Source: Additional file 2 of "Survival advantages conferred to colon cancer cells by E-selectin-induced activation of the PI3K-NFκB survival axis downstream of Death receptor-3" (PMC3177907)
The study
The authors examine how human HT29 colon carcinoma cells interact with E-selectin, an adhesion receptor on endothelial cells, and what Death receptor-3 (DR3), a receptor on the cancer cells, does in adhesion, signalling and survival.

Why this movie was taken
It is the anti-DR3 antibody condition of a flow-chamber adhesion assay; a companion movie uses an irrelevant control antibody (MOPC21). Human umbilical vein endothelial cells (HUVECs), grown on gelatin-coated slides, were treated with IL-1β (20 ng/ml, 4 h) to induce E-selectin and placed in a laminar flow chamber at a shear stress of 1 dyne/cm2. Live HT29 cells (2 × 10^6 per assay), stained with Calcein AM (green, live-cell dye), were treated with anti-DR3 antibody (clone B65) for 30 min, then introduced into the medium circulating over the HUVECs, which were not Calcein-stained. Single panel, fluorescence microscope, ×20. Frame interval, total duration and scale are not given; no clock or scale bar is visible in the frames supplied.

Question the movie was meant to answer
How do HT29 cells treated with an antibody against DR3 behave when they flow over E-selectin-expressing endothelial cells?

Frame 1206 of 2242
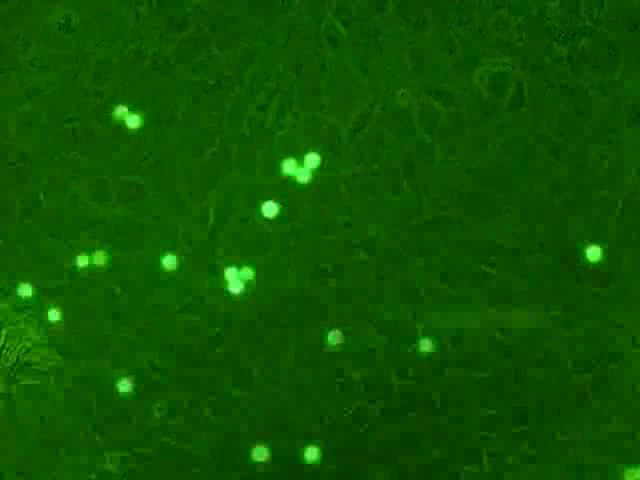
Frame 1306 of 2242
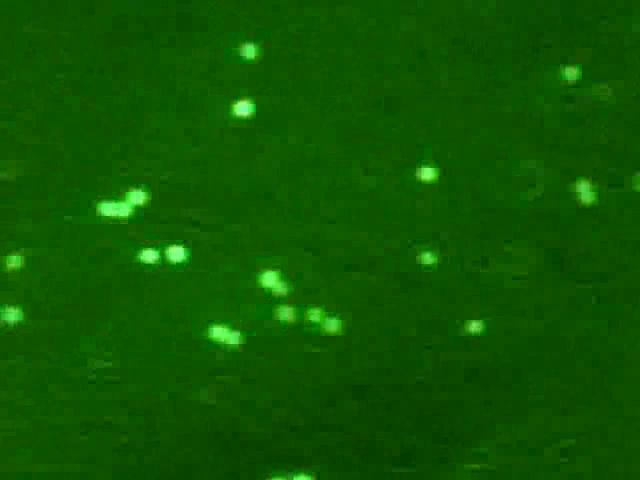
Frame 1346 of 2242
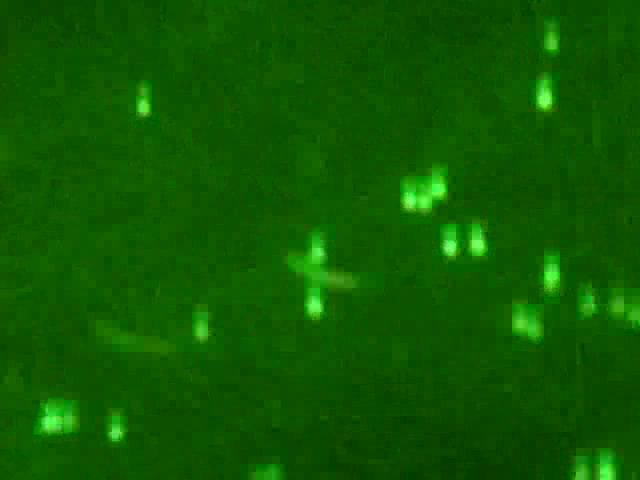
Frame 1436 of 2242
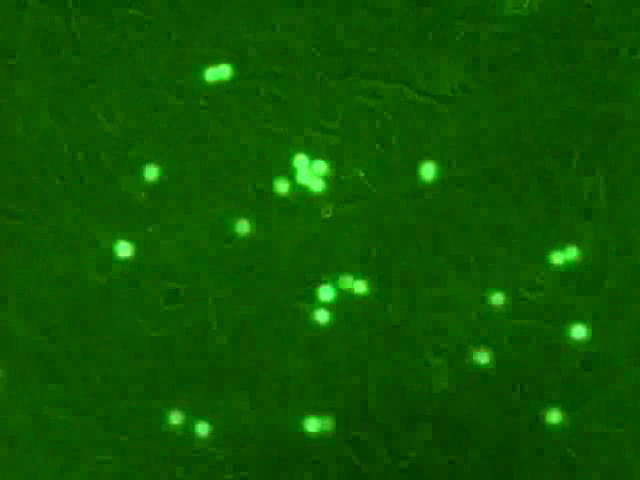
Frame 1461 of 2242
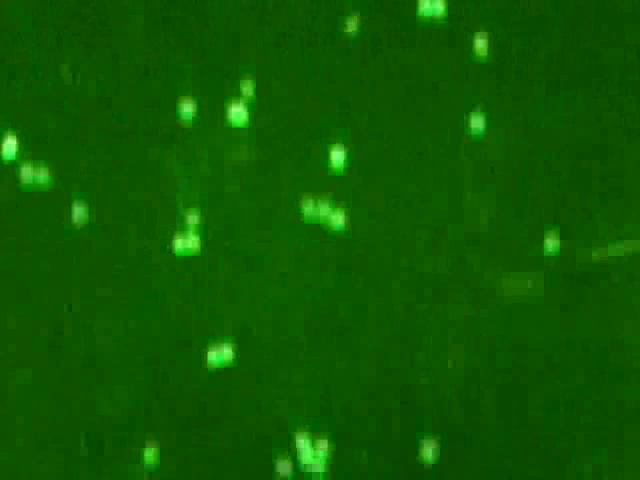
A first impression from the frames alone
Bound HT29 cells ring a radial structure in the endothelial layer. At 1267 roughly eight bound HT29 cells lie around the margin of a spoked patch whose centre looks empty. The structure is fixed to the substrate: its textured edge and two bordering cells are already present at 1206 with the same spacing. The single that rolls eight to nine diameters (note 8) ends beside cells at this margin. The notes do not mention the structure. Inference: it could be a contracted or whorled HUVEC group with high E-selectin at its edge, a raised patch disturbing flow, exposed matrix, or a deposit. It offers a visible candidate cause for patchy capture.

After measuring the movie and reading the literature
Cancer cells sit around one odd patch
In one field of one film, 9 of 31 cancer cells in view (8 of them staying put) sit around the visible edge of a single bright, radially streaked patch in the blood-vessel cell layer, more than chance placement gives, but what the patch is and whether it captures cells is untested.

First, what could not be tested: no stain, nuclei or flow map exists, and only one patch was filmed, partly outside the frame. Cause is therefore open.

The structure is real. At 1265-1273 a bright patch with fine radial streaks sits at the top edge of the view, and its right flank was already visible at the left edge from 1205 to 1249. Two border cells keep the same spacing through the stage moves, so it is fixed to the substrate. It is about 200 px wide, some 14 cancer-cell diameters.

Bound HT29 cells gather at its visible margin: 9 of 31 cells in the field, 8 static and 1 rolling. With the outline redrawn free of cell halos, 9 lie within -20 to +40 px of it where about 2.5 are expected, and none at 40-100 px. Placing other fields' cell patterns whole over the same band gives 1.3 on average (P 0.0005 for the 8 static cells). The stricter test, shifting this field's own cells, gives 2.4 (P 0.03; P 0.01 for 6 static groups). So a real enrichment is likely, but moderately and after the fact.

Against it, searching each field for its best hollow ring finds nine-cell rings in four other fields of this movie without such a patch, and this field is then unexceptional (P 0.42), with larger rings in the controls. The empty centre proves nothing; fewer than one cell is expected there.

One part of the finding is wrong. The rolling single does not stop beside the margin cells: it travels about 160 px below the patch, pauses around 1241-1249, passes a static cell and is still moving at 1277. One other cell newly stops at the left margin between 1269 and 1273.

A contracted, wrinkled or lifted endothelial area is my preferred reading, about even odds; coincidence in a clumpy field is next, a foreign deposit third. No comparable patch was seen by eye in 3 of 3 companion movies, but the automated search was not specific.

The source paper calls the layer a tight monolayer and reports cells per field; neither the passages read nor Figure 1 shows the patch. The nearest known result is tumour cells attaching inside gaps of drug-retracted HUVECs; related are progenitors at endothelial discontinuities under flow and capture beside an adherent cell. What is left is one uncontrolled example. It does not explain patchy capture in these films, since the densest groups occur where no such patch is visible.

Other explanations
1) Chance in a clumpy field. For: bound cells cluster in many fields, best-ring search finds equals without a patch, location noticed post hoc. Against: with the patch fixing the location, 8 static cells or 6 static groups exceed both nulls. About 0.3.
2) Foreign deposit or growth (crystal, fibre tuft, contaminant colony) acting as an obstacle. For: brightness, sharp fine streaks, only one seen. Against: nothing identifies it. About 0.15.
3) Codec or illumination artefact. Against: persists at two stage positions with fixed cell spacing. About 0.03.
4) E-selectin-rich endothelial group as the specific cause: untested, a subset of the preferred reading, about 0.1 within it.
5) Exposed gelatin or matrix: precedent in PMC5652804 for retracted HUVECs; here adhesion was reported E-selectin dependent, and 0 interior cells is uninformative. A subset of the preferred reading, untested.

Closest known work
Nearest opened: PMC5652804 (passages): pretubulysin retracts HUVECs, exposes collagen, and breast cancer cells adhere mainly inside the gaps through beta1 integrin. Same: tumour cells concentrate at endothelial discontinuities. Differs: drug-made gaps, 10-minute adhesion then wash, cells inside gaps; here one unidentified patch under flow, cells at its margin.
PMC4927957 (passages opened): endothelial progenitors under flow attach at gaps in subconfluent endothelium and to exposed matrix. Differs: other cell type, not dependent on selectin-type adhesion molecules.
PMC3281875 (passages opened): an adherent cell alters near-wall shear, and tumour cells are captured on its downstream side. Differs: the bump is one leukocyte.
PMC10560084 (passages opened): HT29 rolling and firm adhesion on IL-1-activated HUVECs; passages returned do not map adhesion against monolayer structure.
PMC6543489 (abstract opening only): activated endothelial subpopulations with distinct phenotypes; a lead for patchy E-selectin.
Left as new: one example of HT29 cells enriched at the margin of a radial patch under flow; no new mechanism.

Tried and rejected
Codec or illumination artefact: rejected by persistence and fixed spacing through stage moves. Rolling cell ending at the margin: rejected by tracking. Empty centre as exclusion: rejected, about 0.7 cells expected. Hollow ring as exceptional by shape: rejected. Enrichment produced by cell halos in the first outline: rejected, it persists with halos masked. Automatic search for similar patches: finds the known case but not specific; high hits elsewhere were elongated cells, a chamber edge or cell halos; its first version returned no output. Polar unwrapping gave no clean single hub. Literature searches for patchy E-selectin/HT29 capture found no direct match.

